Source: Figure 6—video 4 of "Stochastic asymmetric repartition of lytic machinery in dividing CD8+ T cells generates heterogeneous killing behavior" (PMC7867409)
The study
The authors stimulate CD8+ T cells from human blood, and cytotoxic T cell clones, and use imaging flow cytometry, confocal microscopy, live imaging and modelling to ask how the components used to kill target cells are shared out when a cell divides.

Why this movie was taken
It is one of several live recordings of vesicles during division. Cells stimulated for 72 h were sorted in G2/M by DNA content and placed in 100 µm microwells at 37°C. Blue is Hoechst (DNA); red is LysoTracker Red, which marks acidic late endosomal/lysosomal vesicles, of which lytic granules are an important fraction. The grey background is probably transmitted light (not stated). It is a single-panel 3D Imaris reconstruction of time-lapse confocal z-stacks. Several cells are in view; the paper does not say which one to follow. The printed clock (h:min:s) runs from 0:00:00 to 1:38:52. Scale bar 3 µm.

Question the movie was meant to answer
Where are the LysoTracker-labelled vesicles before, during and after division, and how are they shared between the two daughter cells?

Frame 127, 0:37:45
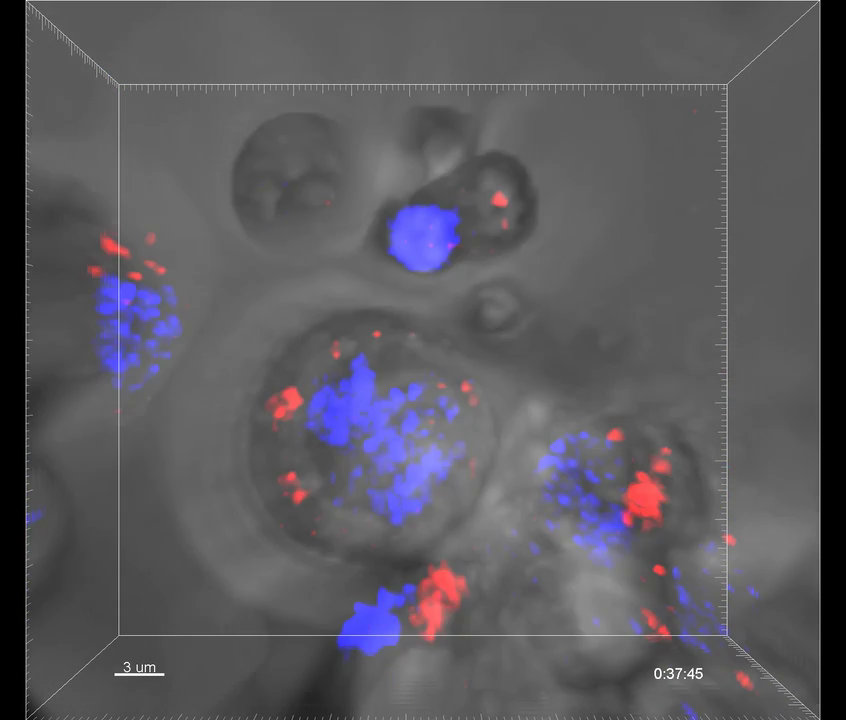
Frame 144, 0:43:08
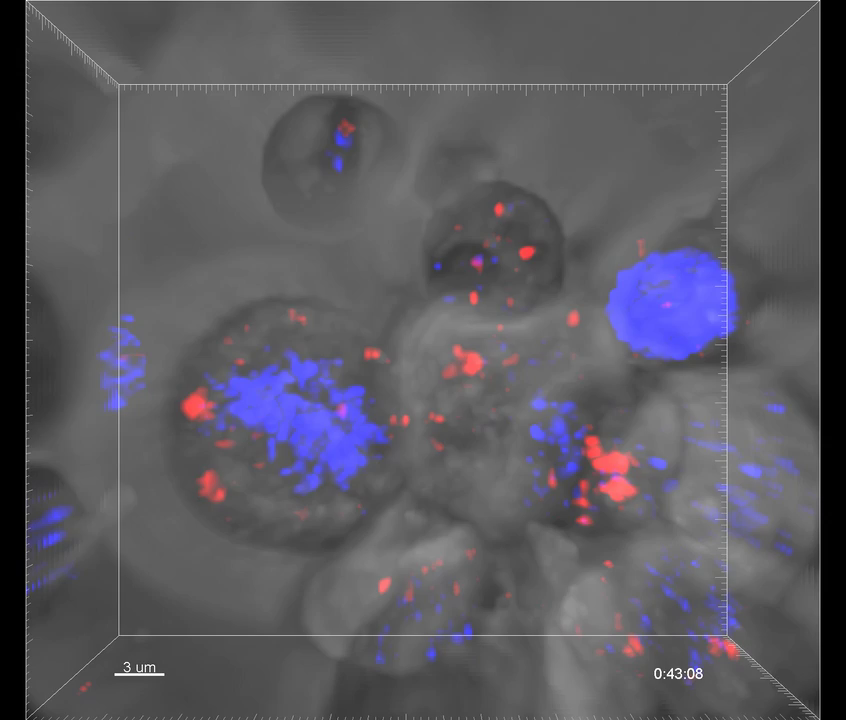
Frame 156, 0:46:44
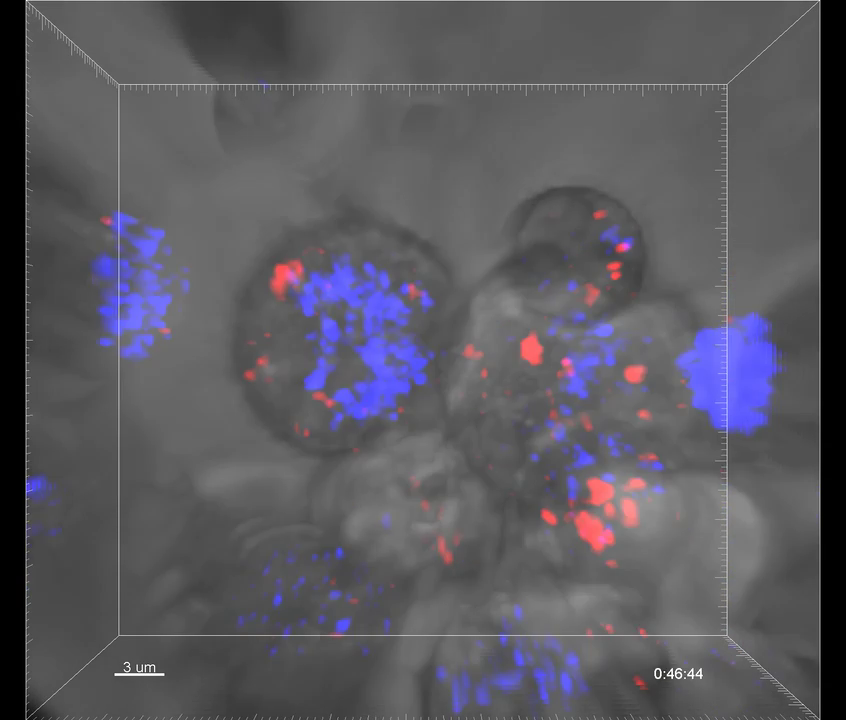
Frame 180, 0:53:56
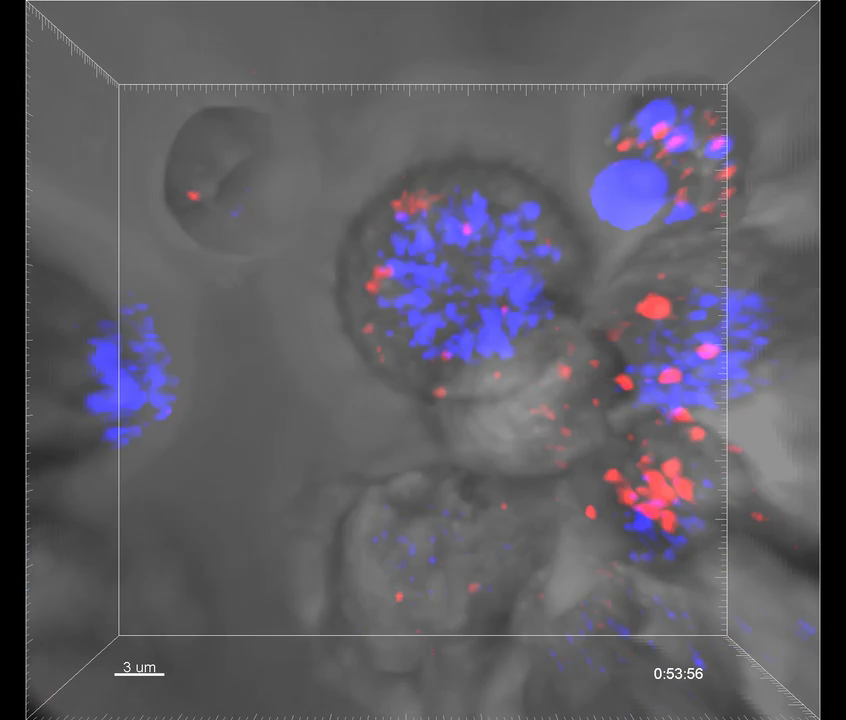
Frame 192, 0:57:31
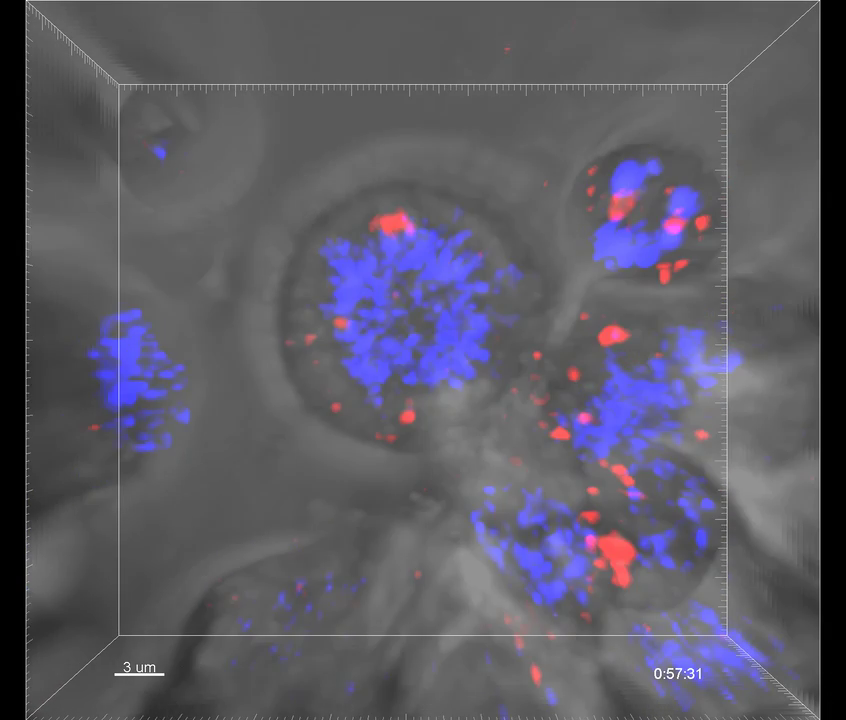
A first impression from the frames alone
Vesicle clusters mostly stay on the free, non-contact flank while the chromosome array changes orientation. Seen: from about 0:36 to 1:12 the main LysoTracker clusters are mostly on the outer side of the cell, away from the cell group. Over the same period the DNA looks like a band, ring, rosette, band and ring again. The bias is weaker or lost around 0:57-1:05, then returns to the same side. Inference: vesicles fixed to spindle poles should move with the spindle. A steady cortical flank instead suggests that a cortical patch, actin or the contact geometry holds them. Inheritance would then depend on how the final plate is oriented relative to that patch, giving chance asymmetry without an active sorting rule. The second mitotic cell often has its clusters toward the first cell, so any rule is not simply 'away from contacts'.

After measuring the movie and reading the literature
Two vesicle clumps linger on one side
In one dividing killer T cell, two large clumps of acidic vesicles stayed on the outer side for most of 36 minutes while small vesicles did not, and nothing in the movies shows that neighbours or a fixed patch at the cell edge hold them there.

What cannot be tested comes first: these are rendered movies without a spindle, centrosome or actin label, and only one mitotic cell with neighbours could be measured. Nothing here can establish a cause.

The first reader saw that, in the large mitotic T cell, LysoTracker clusters stay away from the neighbours while the chromosomes change shape, and suggested a fixed cortical site. The first half is largely right for this one cell. The red centroid lies in the left half in 19 of 20 stacks between frames 123 and 243, with a direction resultant of 0.84, and this continues to early anaphase. An automatic estimate of neighbour direction agrees in only 15 of 20 stacks, though it is unreliable early.

What lies behind it is small. Only large bodies are one-sided: 94% of 33 sightings, against 55% of 113 small puncta. Two bodies carry about two thirds of the red area, and the same objects at random angles give nearly the same offset, 0.34 against 0.37 radii. Persistence is the unusual part, for about two objects. Hidden signal is unlikely, since DNA and small puncta are not depleted on the contact side. The weakening around one hour coincides with loss of red signal and a partly cut-off cell.

The step to a cortical patch does not follow. The chromosome array turned little in the image plane (resultant 0.77); most band-to-ring changes look like tilts in depth, which could leave clusters on the same side even if they travelled with the spindle. The GrzB movies do not settle it. In video 2 granules turned with the plate for five consecutive samples, but the other five samples disagree, and in video 1 only one of eight samples lies near the plate end. The link in the main movie is not significant (r=0.45, p=0.14).

Neighbours are not shown to be the cause either. The isolated cell in video 3 lacks the bias (large-object resultant 0.21, offset below chance). That fits a neighbour effect as well as chance, since it is one cell against one. Against it, small puncta ignore the neighbours, and the second mitotic cell often has clusters toward the first.

The simplest account is slow, large aggregates placed by chance. The paper already reports no preferred place, possible transitory aggregates and random sharing. Its Figure 6D shows this cell only from 1:28, and the other figures opened do not plot position. What is left as new is a description of one cell.

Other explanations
1. Clusters ride with the chromosome array, or the whole cell rolls (about 25%; compatible with the main account). For: in video 2 the granule centroid turned from 296 to 357 deg while the plate turned from 99 to 173 deg over frames 101-181, 0-16 deg from the plate end (5 consecutive samples; 2-18 deg with the DNA centroid as centre). Against: the other 5 of 10 video 2 samples are 27-90 deg away, mean 30 deg; video 1 is 1/8 within 20 deg, mean 54 deg, against 45 expected by chance. In the main movie, cluster-pair midpoint against DNA axis r=0.45, p=0.14, n=12 (steps r=0.69, n=8; thresholds varied post hoc); whole-centroid steps r=-0.01; mean angle 31 deg against 33-44 in circular shifts.
2. Fixed cortical patch or actin tether (about 15%). For: lab-frame persistence. Against: no actin or tubulin channel; modest in-plane rotation makes the test weak; the video 2 granules moved about 60 deg in the lab frame. Not excluded.
3. Neighbour contact keeps large clusters away (about 10%). For: 10/10 late stacks; the isolated cell lacks the bias. Against: small and middle-sized puncta are 54-55% left; the second mitotic cell differs; one cell only.
4. Neighbours hide red on the contact side (about 5%). Against: blue is 0.50/0.50 between halves and small puncta are 55/45.
5. Chromosomes exclude vesicles (minor). DNA shifted only 0.06 r toward contacts; DNA-free area 0.50/0.50.
Percentages overlap and are judgement.

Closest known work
Nearest: PMC7867409 (source, passages opened): same cell, random sharing, transitory aggregates. Left as new: only the description that two large clusters stayed on one side of one cell for about 36 min. It cites Bergeland 2001 (MDCK, stochastic endosome/lysosome partitioning; not opened).
PMC8836802 (passages opened): asymmetric lysosome inheritance in human neural stem cells with live LysoTracker; no fixed flank relative to contacts in the passages read.
PMC8909281 (passages opened): mitotic lysosomes are larger and less acidic in U2OS; not about position.
PMC11076292 (passages opened): metaphase actin wave shuffles mitochondria; other organelle.
PMC7521479 and PMC4910015 (abstracts only): cortex and adhesion geometry orient the spindle, not lysosomes.

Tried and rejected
Random-angle null for the offset (not exceeded); same null in video 3 (observed 0.17 below null 0.27); left/right blue control for occlusion (no loss); DNA-free area as steric null (0.50); automatic contact direction (unreliable before about 165; r=-0.01); centroid against DNA-axis steps (r=-0.01) and circular shifts (suggestive only); cluster pair against DNA axis (p 0.07-0.16 across thresholds and windows). Plate-end rule tested in video 1 and failed (1/8; 2/8 with DNA centre); in video 2 5/10. My earlier draft leaned on the five agreeing video 2 samples; I lowered that rival. Videos 1 and 2 were sampled at 8 and 10 frames with hand-set centres, not at every time point. Video 5: cell A offset 0.12-0.46 at 38-85 deg in 4 stacks, cell B too little red. Frames before 115 not used: cell identity across 109-115 is uncertain.

